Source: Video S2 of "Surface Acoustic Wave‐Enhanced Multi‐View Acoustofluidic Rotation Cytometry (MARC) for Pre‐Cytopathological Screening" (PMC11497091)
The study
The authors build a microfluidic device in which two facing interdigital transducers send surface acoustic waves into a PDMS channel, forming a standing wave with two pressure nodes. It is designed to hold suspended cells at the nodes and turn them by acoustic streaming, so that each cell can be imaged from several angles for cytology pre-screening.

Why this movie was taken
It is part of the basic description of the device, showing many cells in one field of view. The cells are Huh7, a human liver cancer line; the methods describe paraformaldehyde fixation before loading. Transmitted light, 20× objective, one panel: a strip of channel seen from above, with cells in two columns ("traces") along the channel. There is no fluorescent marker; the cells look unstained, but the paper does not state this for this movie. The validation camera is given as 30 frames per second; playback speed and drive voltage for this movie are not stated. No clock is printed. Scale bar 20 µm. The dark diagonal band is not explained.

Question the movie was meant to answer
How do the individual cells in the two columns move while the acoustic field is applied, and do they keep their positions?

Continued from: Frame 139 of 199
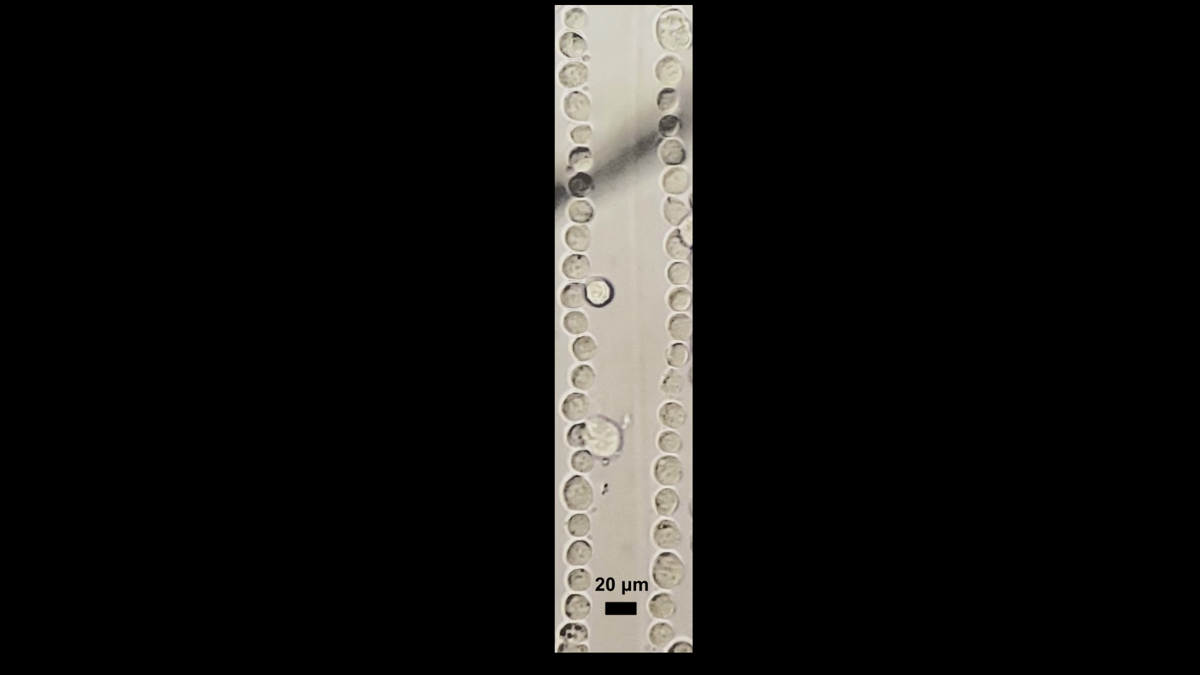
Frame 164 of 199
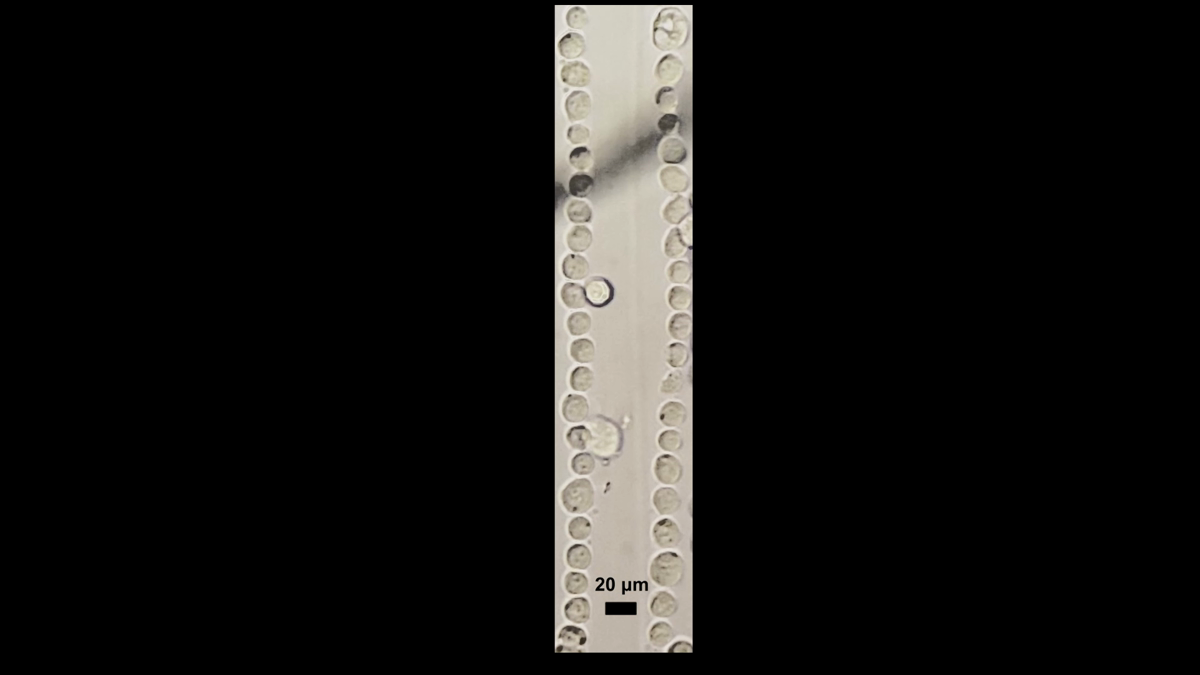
The cells remain held in line and rolling, with another landmark on the particle-bearing cell keeping time. The particle leaves its host's outer flank, is hidden, and reappears on the inner flank around frames 151–156, about 40–47 frames after its last visit there. Low in the left column, turning is slower: one cell's granule moves only from just inside the midline to the inner rim over about frames 157–164, and the cells here have been repeating their views every 60 to nearly 100 frames. Streaming torque therefore looks steady for each cell but probably weaker, or more opposed by drag, in this stretch. The host's dark cap becomes a solid, ragged-edged patch, while its cornered neighbour away from the band turns a rounder face with a dark rim patch into view.

Axial motion now differs between columns: lower left cells creep about 2 µm, upper left cells barely move, and much of the right column shifts about 1 µm the opposite way. Uniform bulk flow, which I had favoured after frame 129, therefore cannot be the whole explanation; uneven streaming or axial acoustic gradients probably contribute.

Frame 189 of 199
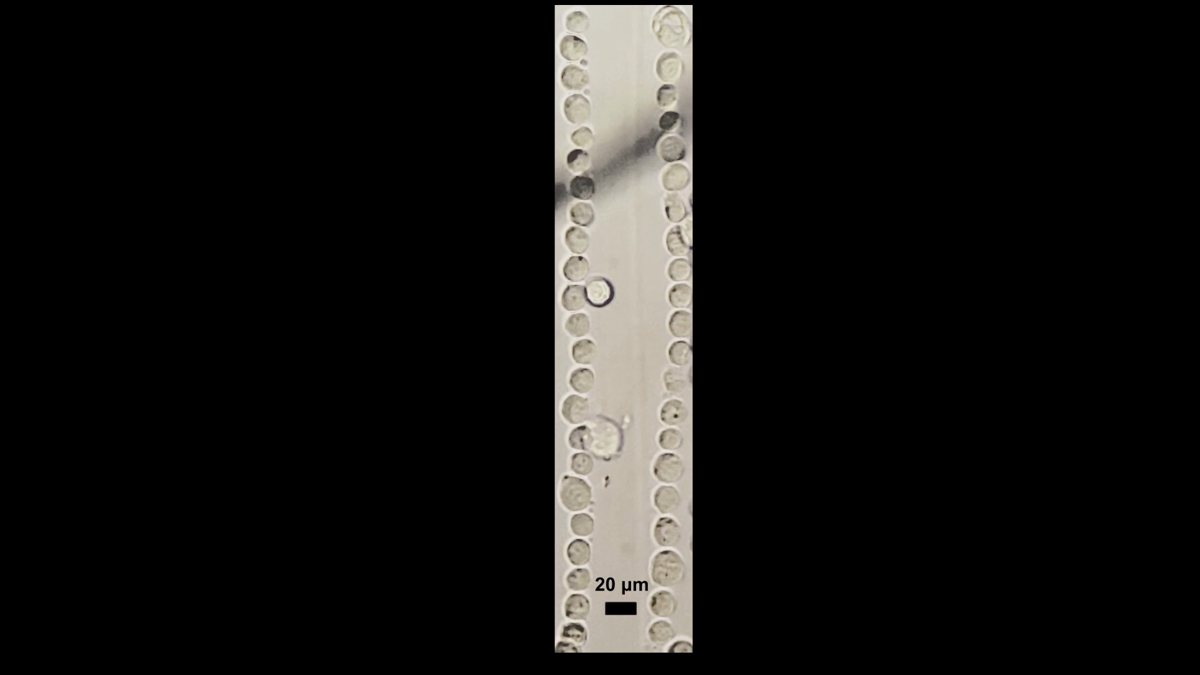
The cells keep rolling at their nodes, and a clear half turn appears in the left-column cell at the band's lower edge. Its dark granule lingers at the inner rim until about frame 172, crosses the middle and reaches the outer rim by frame 189. Next to it, the attached particle returns to its host's outer flank around frames 172–177, roughly 40 frames after its last stay, then disappears. Both timings fit steady streaming torque on rigid, fixed bodies. Other views recur too: the small cell beyond the host turns its cornered side back into view, and the large right-column cell again shows a curved internal boundary.

Upper and lower left cells creep about 2 µm toward each other, while the right column moves about 1 µm the same way as the lower left cells. Free debris also follows the lower cells, so local flow probably contributes, but convergence points to uneven streaming or axial acoustic gradients. Host and neighbour now sit slightly staggered, perhaps from crowding or eccentric rolling.

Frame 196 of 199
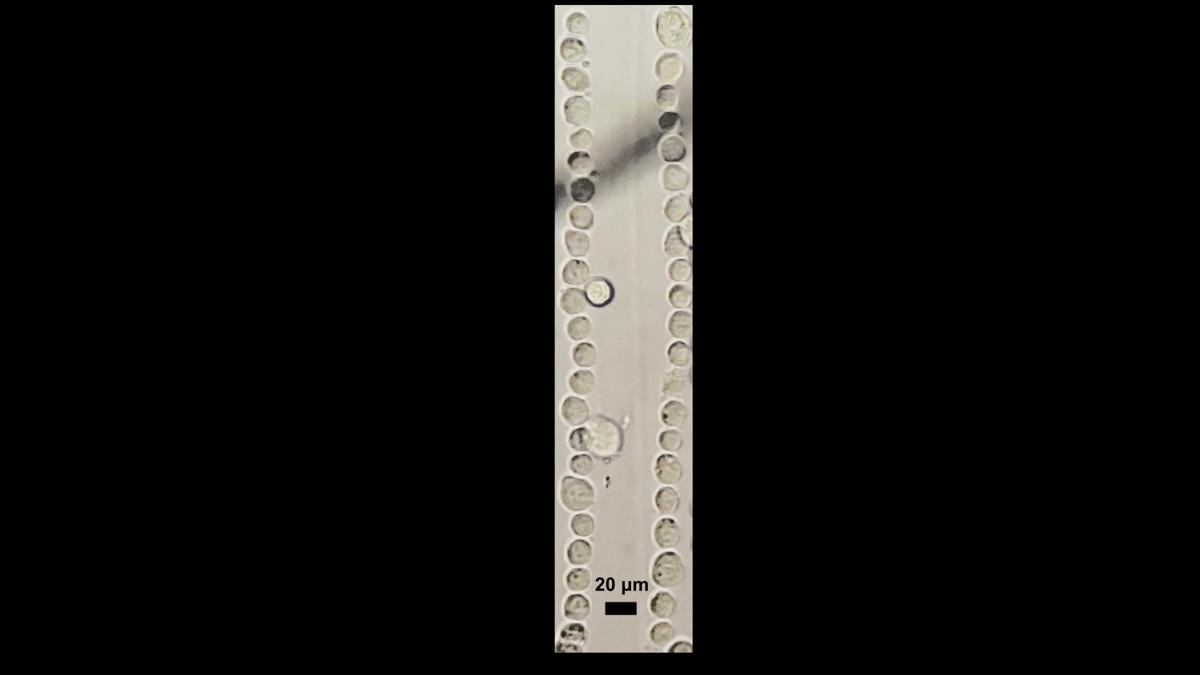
The cells are still rolling almost in place as the movie ends. In the left-column cell above the dark band, the attached particle emerges on the inner flank around frames 190–191, then lingers there as a compact dark body. Its last stay there was about 40 frames ago, so near-constant streaming torque has held throughout. The host's dark patch narrows to an arc again, a recurring view that supports rotating contents. In the right column, a granule goes from near the centre to the inner edge in about 5–6 frames, while the large end cell turns its compartments back into view. A pale left-column cell below the band presents a flattened side, as expected of a rigid, irregular body.

Upper and mid-left cells creep about 2 µm toward almost stationary lower neighbours, and the host moves with them. The right column barely moves. Overall, the nodes align the cells and streaming probably spins them, but axial position is only loosely held.

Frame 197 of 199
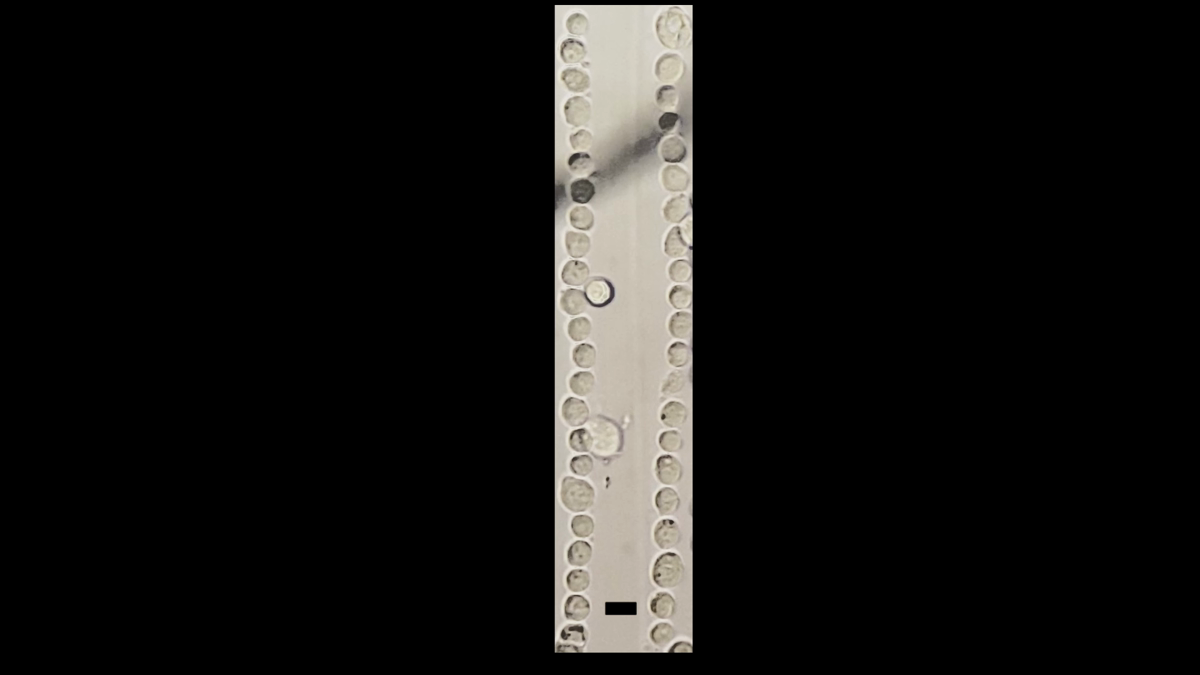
The cells keep rolling at an unchanged pace, and a single frame interval shows only a small step of it. Low in the left column, one cell's granule slides about 1 µm inward across its midline. This interval shows a larger step than usual in the cells, as every fourth one does in this file, probably because a camera frame was dropped. The step therefore fits the slow turning of about 70 frames per turn seen in this cell, rather than the faster rate of the particle-bearing cell. In the large right-column cell, a dark granule shifts slightly toward the inner edge. Above the dark band, the attached particle thins against its host, probably beginning to turn out of view on the inner flank.

Granules on the host and a fold in its cornered neighbour stand out more sharply, but this may partly be a change in image sharpness. Lower cells in both columns shift half a micrometre or less the same way, too little to revise the picture of loose axial holding.

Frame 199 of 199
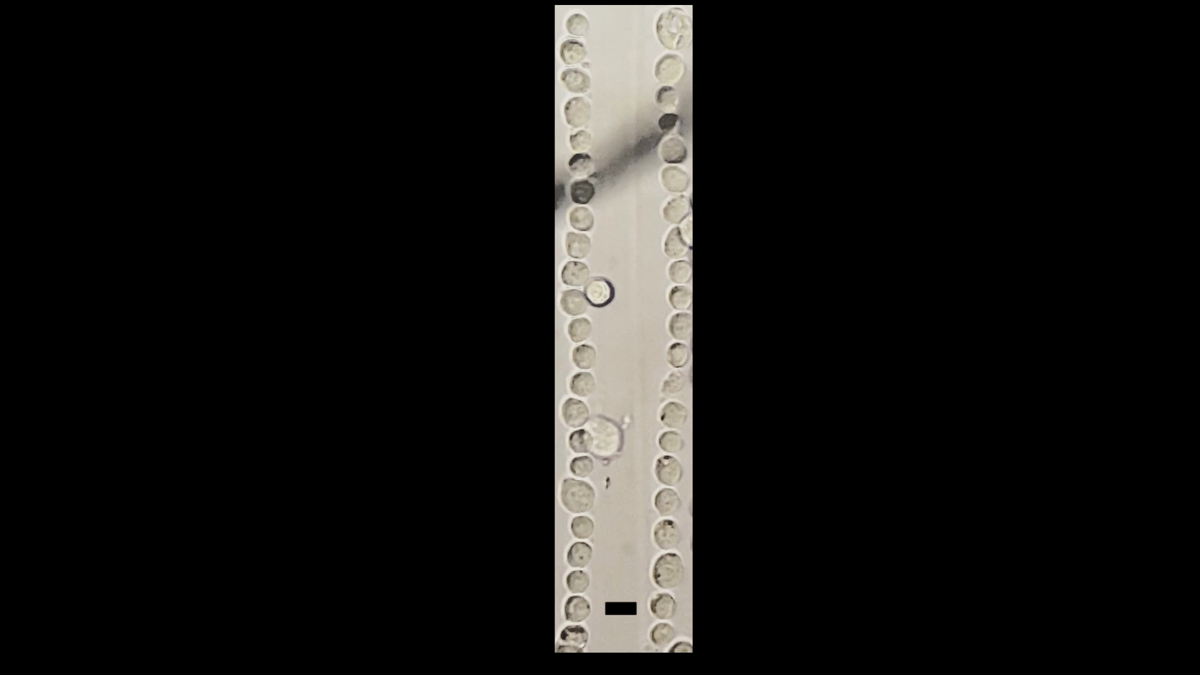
The cells end the movie still rolling about axes along the channel, without visibly slowing, so the streaming torque is probably still acting. Low in the left column, one cell's granule moves about another micrometre inward, while a granule in the large right-column cell edges toward its inner rim. These inward steps would mean opposite spins if both marks lie on the same-facing surface, which this view cannot establish. In a cell farther up the right column, a dark inclusion narrows at the inner rim, as expected for a mark turning edge-on.

Above the dark band, the host's divided cap joins into a continuous arc, again suggesting rotating contents. Its attached particle is now a thin, paler wedge on the inner flank, the form it took when leaving that flank around frame 159, so it is probably turning out of view.

The host and lower left cells creep about half a micrometre along the channel, while the stuck cells stay put. The movie thus shows sustained rolling with firm lateral alignment but only loose axial holding.

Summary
Paraformaldehyde-fixed Huh7 cells are passive bodies here: radiation force probably collects them at the two pressure nodes, and streaming probably supplies the viscous torque that turns them. They are already in two columns at frame 1 and roll about axes along the channel to frame 199. A particle attached to a left-column cell is on its inner flank near frames 19, 69, 111, 153 and 194, so its first turn takes about 50 frames and later ones about 42. Every fourth step in the file is roughly doubled, as if one camera frame in five was dropped; 42 frames would then be about 1.75 s at 30 camera frames per second, or 1.4 s without dropped frames. Rates differ: views recur every 34–56 frames in the right column and 39–49 in most of the left, but only every 60–97 among the lowest left cells. No cell visibly slows.

Both columns stay in line laterally. Relative to the stuck cells, the right column creeps about 3 µm by frame 60, then ends near its start. Left-column cells end about 11–14 µm from their starting positions, nearly a cell diameter, mostly after frame 70. Free debris follows the right column's back-and-forth closely, so slow flow probably carries everything. The left column's extra drift, spacing changes and occasional opposite motion need something more, perhaps uneven streaming or axial acoustic gradients. The two bright-rimmed cells stay put without turning, and left-column cells overlap the larger one with both outlines visible, so they are probably stuck to a surface at another height.

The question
Largely answered. In 36 of 40 tracked cells, including smooth, pale ones, the internal view recurs periodically, whereas the stuck cells and empty fluid show no such recurrence; the other four are cut off, shaded by the band or partly covered by the large stuck cell. The rolling is best shown by the attached particle at frames 1, 19, 46, 69, 94, 111, 134, 153, 174 and 194, and by the inclusion crossing the cell at the band's lower edge between frames 172 and 189. Cells hold position firmly across the channel but only loosely along it, as comparing frames 1, 70, 121 and 199 shows. Opposite spin in the two columns is unresolved because surface depth is unknown. No sound-off period is shown, so the acoustic cause is inferred. The paper's voltage comparison (Video S4) supports it: cell images change over faster at higher drive voltage, although its playback speed is not stated.

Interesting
1. The dark crescents may be mainly optical. By frame 199 the cell from the band's lower edge has moved out and paled, its neighbour has moved in and darkened throughout, and the particle-bearing cell's cap is heavier nearer the band. This weakens my emphasis on rotating contents, which may only modify the caps. Fairly confident. Test: remove the band, or match the medium's refractive index.

2. Rolling rate is local. Neighbours in the right column share nearly the same period, with patches near 39 and near 35 frames, while the lowest left cells are slower by up to two- to threefold, including a large irregular one beside the big stuck cell. A bead on that stuck cell's rim swings in and out about every 36 frames although the cell itself does not turn. Streaming strength, cell shape and contact drag could each contribute. Confident of the differences, not of the cause. Test: track tracer beads around single cells.

3. The large cell at the end of the right column repeatedly shows several clear compartments and a curved internal boundary. These could be vacuoles, lipid droplets or several nuclei; fixation damage is possible. Low confidence on identity. Test: nuclear, neutral-lipid and membrane dyes, comparing live and fixed cells.

4. Cornered outlines and the attached particle recur with rolling, so these are rigid features. The particle could be a detached bleb, a cell fragment or debris stuck on during fixation. Confident of rigidity, not of origin. Test: membrane and DNA staining, with imaging before and after fixation.

